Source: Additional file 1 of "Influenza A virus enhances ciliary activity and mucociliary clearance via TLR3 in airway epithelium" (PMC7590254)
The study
The authors keep pieces of mouse trachea in short-term organ culture, with or without influenza A virus, and test whether brief infection affects ciliary beating and the fluid flow that cilia drive, and whether the receptor TLR3 plays a part.

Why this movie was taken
It is the uninfected control, wild-type BALB/c trachea, to be compared with a companion movie of trachea cultured with virus for 1 h. The opened trachea lies with its luminal (ciliated) face down in medium containing 0.2 µm red fluorescent polystyrene beads, shown here in greyscale, and 0.5% methylcellulose, which raises viscosity to steady the bead movement. Beads under the epithelium are viewed from below on an inverted fluorescence microscope (×20 objective, room temperature). The beads report fluid movement; the cilia are not labelled. Single panel; the yellow bar is 80 µm and the grey strip at the right edge is part of the display. The frame interval is not given.

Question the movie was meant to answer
How do beads move over the surface of uninfected trachea, in what direction and how fast?

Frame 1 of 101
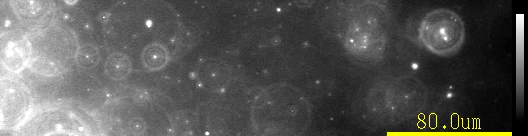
The multiciliated cells of this mouse trachea, lying just out of view above the beads, are the motor of mucociliary clearance. Each carries a few hundred motile cilia, in which axonemal dyneins use ATP to slide microtubule doublets and bend the shaft. A fast effective stroke followed by a bent recovery stroke gives net push. Because planar polarity aligns basal bodies within and between cells, these strokes add up to directional flow, in the living animal toward the larynx, carrying mucus, particles and microbes out of the airway. In mouse trachea, ciliated cells share the surface with many secretory club cells, so the drive is patchy locally but smooth when summed.

This uninfected tissue sets the baseline for asking whether an hour of influenza A, possibly sensed through the RNA receptor TLR3, alters that transport. Room temperature and methylcellulose probably make flow slower than in vivo.

For now, the beads are suspended through the fluid at several depths: some are sharp points, others defocused rings, and the larger bright spots are probably clumps. The haze at one side may be concentrated beads or nearby tissue. The sharp beads are not drawn into streaks, but a single frame cannot establish flow, its direction or its speed.

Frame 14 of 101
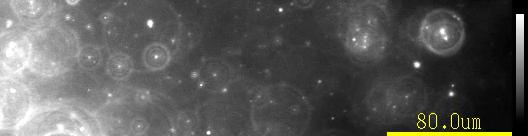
The fluid beneath the epithelium is creeping steadily in one direction, probably because of the summed push of many ciliated cells. Most in-focus beads, and several mildly defocused ones, shift together away from the hazy side without reversing, by roughly 0.7–1 µm near the haze and up to 1.6 µm at the far, darker end, where they also edge slightly sideways. That small, consistent advance is what net transport looks like, whereas Brownian motion would scatter neighbouring beads in different directions.

The brightest large ring, with its central clump, and some of the broad rings in the haze stay essentially in place. These beads are probably stuck to the dish or to tissue or mucus, and their stillness argues against simple stage drift. Weak bulk convection could still contribute, since no cilia are visible.

The movement is only about 0.06–0.12 µm per frame. Without the frame interval this cannot become a speed, nor can its direction be assigned toward the larynx without knowing the tissue's orientation.

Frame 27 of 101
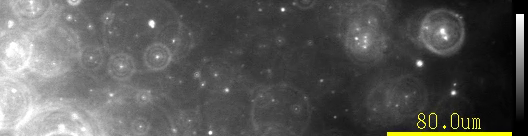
The epithelium's net push, if cilia are the source, is being sustained without visible surges or pauses. At this scale viscosity dominates and bead motion dies almost at once when the drive stops, so such a sustained advance needs a continuous force. Here beads keep moving away from the hazy side at a nearly constant pace, while the large ringed clump stays fixed beside a bead that moves past it.

The flow is not uniform. Sharp beads toward the hazy side and middle advance about 0.9–1.5 µm, whereas the two bright ones at the darker end gain roughly 1.6–1.9 µm and veer sideways, so the stream bends there. A few faint beads between the haze and the middle creep only about 0.4–0.6 µm beside faster neighbours. Uneven ciliated-cell cover or alignment could cause such differences, as could bead depth between the cilia and the dish, where flow falls to zero.

No to-and-fro jiggle at beat frequency can be judged. The displayed beads advance in small steps at only two of every four frames, so individual strokes would be missed even if they reached this depth.

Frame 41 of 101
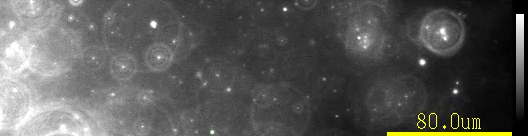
The fluid is still being driven at essentially the same slow rate, consistent with a baseline ciliary drive that neither fades nor builds. Most sharp beads advance about 1–1.5 µm away from the hazy side, and those at the darker end about 1.5–1.9 µm along the same sideways-bent path, both within measurement error of the last interval. The large ringed clump still holds its place.

Bright spots that are probably clumps travel about as far as faint, probably single, beads. Carriage by flow explains this, since it moves small particles together regardless of size, whereas diffusion would shift single beads more. By the same logic, influenza virions, roughly 0.1 µm across, should be carried along when free in such fluid.

At the darker end, a faint bead edges slightly ahead of its bright neighbour. If real, this probably reflects different depths, with flow changing between cilia and dish, but the gain is only a fraction of a micrometre.

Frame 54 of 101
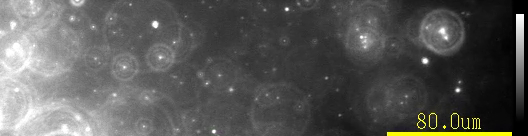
The epithelium's drive, if ciliary, still shows no sign of fading, and the beads advance evenly through the whole interval. The flow gets faster along its path: beads near the hazy side gain about 0.8–1.1 µm, those in the middle about 1–1.5 µm, and the two bright ones at the darker end about 1.6–2 µm while still veering sideways. Because water cannot be compressed, a true speed-up would need fluid drawn in from the sides or from another depth, perhaps where ciliated cells are denser or better aligned. Beads at different depths could also give this gradient.

In-focus beads cross the large faint ring near the middle, which stays fixed like the ringed clump. Such rings come from beads far from the focal plane, so the moving layer lies between or beside stuck ones, probably on the dish or the tissue.

The faint bead does not keep gaining on its bright neighbour, so the earlier lead was probably measurement noise, not a depth effect.

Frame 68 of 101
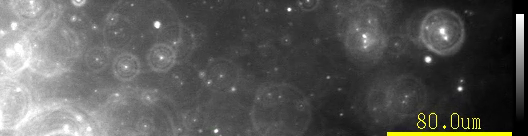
The epithelium's drive, if ciliary, is still steady: beads keep advancing by about 0.8–1.2 µm near the hazy side, 1.2–1.7 µm in the middle and 1.7–2.2 µm at the darker end, with the same sideways bend. Each bead has moved only several micrometres along the stream since the start, so it still samples nearly the same part of the field, and the persistent gradient alone cannot separate uneven ciliary drive from depth.

Within the fixed ring at the darker end, a faint bead closes on a stationary one at about the flow's pace, their separation shrinking from about 5.5 to 4 µm. Stuck and carried beads therefore overlap along the line of sight.

Brownian scatter is strikingly small. Free 0.2 µm beads in water would wander about 2 µm in half a second, so methylcellulose probably damps them, or this interval is brief. In excised mouse trachea, cilia have been reported to carry particles at about 40–50 µm/s (PMC2654158, PMC8008965). Matching that here would require roughly 300–600 frames per second; at an ordinary video rate this flow would be much slower, plausibly because of the thickened medium, the room temperature or the beads' distance from the cilia.

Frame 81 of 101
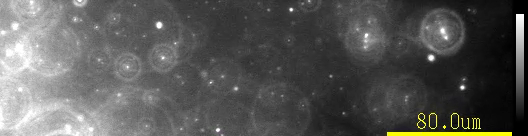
The epithelium's drive, if ciliary, continues unchanged, and comparing beads at different focus now suggests that depth shapes part of the flow. Beads nearest the haze advance about 0.8–1.2 µm, those in the middle about 1.2–1.7 µm, and the two bright ones at the darker end about 2.2 and 1.6 µm, with the same sideways bend.

Defocused beads do not simply match their sharp neighbours. On the hazy side the brightest travelling ringed bead gains about 0.9 µm while the large bright spot beside it gains about 1.2 µm, and a few faint beads within some 20 µm creep only 0.5–0.7 µm. The small faint ring near the fixed clump, by contrast, keeps up with the fastest beads at about 2.1 µm. Such different speeds side by side most simply mean layers at different depths, with flow falling to zero at the dish. The gain in speed from the haze to the darker end could still come partly from uneven ciliated-cell cover or alignment.

Beyond the clump, two small beads travel together, but the leading one blurs while the trailing one sharpens. They probably sit at slightly different depths and are drifting slowly through the focal plane, either on tilted flow or by diffusion.

The faint bead keeps its spacing from its bright neighbour, as shared transport predicts.

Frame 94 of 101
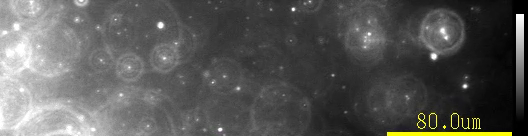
The epithelium's drive, if ciliary, is still holding one steady flow. Beads near the haze advance about 0.8–1.2 µm, mildly defocused ringed ones included, those in the middle about 1.2–1.6 µm, and the two bright ones at the darker end about 1.8–2 µm with the same sideways bend.

One of these bright beads now reaches the edge of the stationary clump's halo without visibly slowing or turning aside. The halo is therefore probably only defocused light, and the clump lies at another depth, too far away to disturb the bead's path.

Summing the intervals, most beads have travelled roughly 5.5–8 µm near the haze and 12–16 µm at the darker end, or about 0.06–0.17 µm per frame. Multiplying by the frame rate would give the speed: at 30 frames per second, for example, 2–5 µm/s. Attributing that speed to cilia would still need a control with beating stopped, because slow convection could also be this even.

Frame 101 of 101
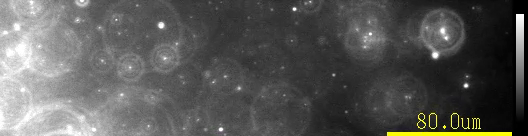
The epithelium's drive, if ciliary, ends the movie as it began, with one slow flow that never reverses. Over this shorter interval most sharp beads gain about 0.4–0.6 µm, and the two bright ones at the darker end about 0.7–1.1 µm with the same sideways bend, so the pace per frame is unchanged within error. One of these beads now overlaps the stationary clump's halo and keeps moving undisturbed, which supports the two lying at different depths.

As the baseline, uninfected trachea therefore shows coherent transport away from the hazy side, about 6–9 µm there and 12.5–17 µm at the darker end over the whole movie. Its true speed still awaits the frame interval.

A faster or slower companion movie would mean altered ciliary output only if bead depth, position and timing match. Bead speed alone also could not separate changed beat frequency from changed stroke amplitude or coordination, the possible targets of any TLR3 signal.

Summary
Multiciliated cells clear the airway by bending hundreds of dynein-driven cilia in asymmetric strokes. Planar polarity aligns those strokes, so many cells add up to one directional flow. Here the cilia are out of view, and beads report the fluid beneath them.

From frame 1 to frame 101, the fluid under this uninfected trachea crept away from the hazy side without a sustained pause, surge or reversal. Over the movie, most beads moved about 6–9 µm near the haze, 9.5–11.5 µm in the middle and 12.5–17 µm at the darker end, where their paths bent sideways. The average pace stayed within about 6% throughout, so the drive neither faded nor built. Large and small beads travelled together, as carriage by flow predicts. A few beads between the haze and the middle crept only 3–4 µm beside faster neighbours, probably at another depth. The large ringed clump and several broad rings stayed put, probably stuck at other depths, which argues against stage drift. Summed ciliary beating probably drives the flow, but no beating was seen. Times are frame numbers only, because the interval is unknown.

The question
Partly answered. Direction is clear: beads move coherently from the hazy side toward the darker end, bending sideways there. Comparing frames 1, 27, 54, 81 and 101 shows this, with the stationary clump as a reference. Relative speed is also measurable, at about 0.06–0.17 µm per frame, nearly constant over time and roughly twice as fast at the darker end as near the haze. In the companion movie of virus-exposed trachea, beads move the same way at typically 0.25–0.42 µm per frame, two to four times further, which is a faster flow if both movies share one frame interval and bead depth. True speed cannot be given without that interval; at 30 frames per second, as an example only, the control would run at 2–5 µm/s. The direction cannot be assigned toward the larynx without tissue orientation, and the movie alone does not prove that cilia drive the flow.

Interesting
1. The flow narrows as it quickens. Between frames 1 and 101, beads on both flanks drift inward over the first half of the path, and nearly all bend the same way at the darker end. Lengthwise stretching and sideways narrowing balance within error, so fluid drawn in from the sides can supply the faster stream. This may reflect denser or better-aligned ciliated cells, with bead depth adding to the differences. Fairly sure of the pattern, unsure of the cause. Test: map bead velocity at several depths, then stain the same tissue for cilia and basal-body orientation.

2. Beat-frequency jiggle cannot be judged, because the displayed beads advance at only two of every four frames. Beads may also lie beyond the ciliary tips, where strokes blend. Test: high-speed imaging of cilia and beads at known distances from the epithelium, with beating stopped as a control for convection.

3. Some beads stay fixed while others pass across their rings, and a few moving beads slowly gain or lose focus. The fixed ones may be stuck to the dish, or held by mucus or unciliated patches that clear poorly; the others probably drift slowly in depth. Sure the fixed ones are stationary, unsure where they lie. Test: focus through depth with labelled mucus and epithelium.

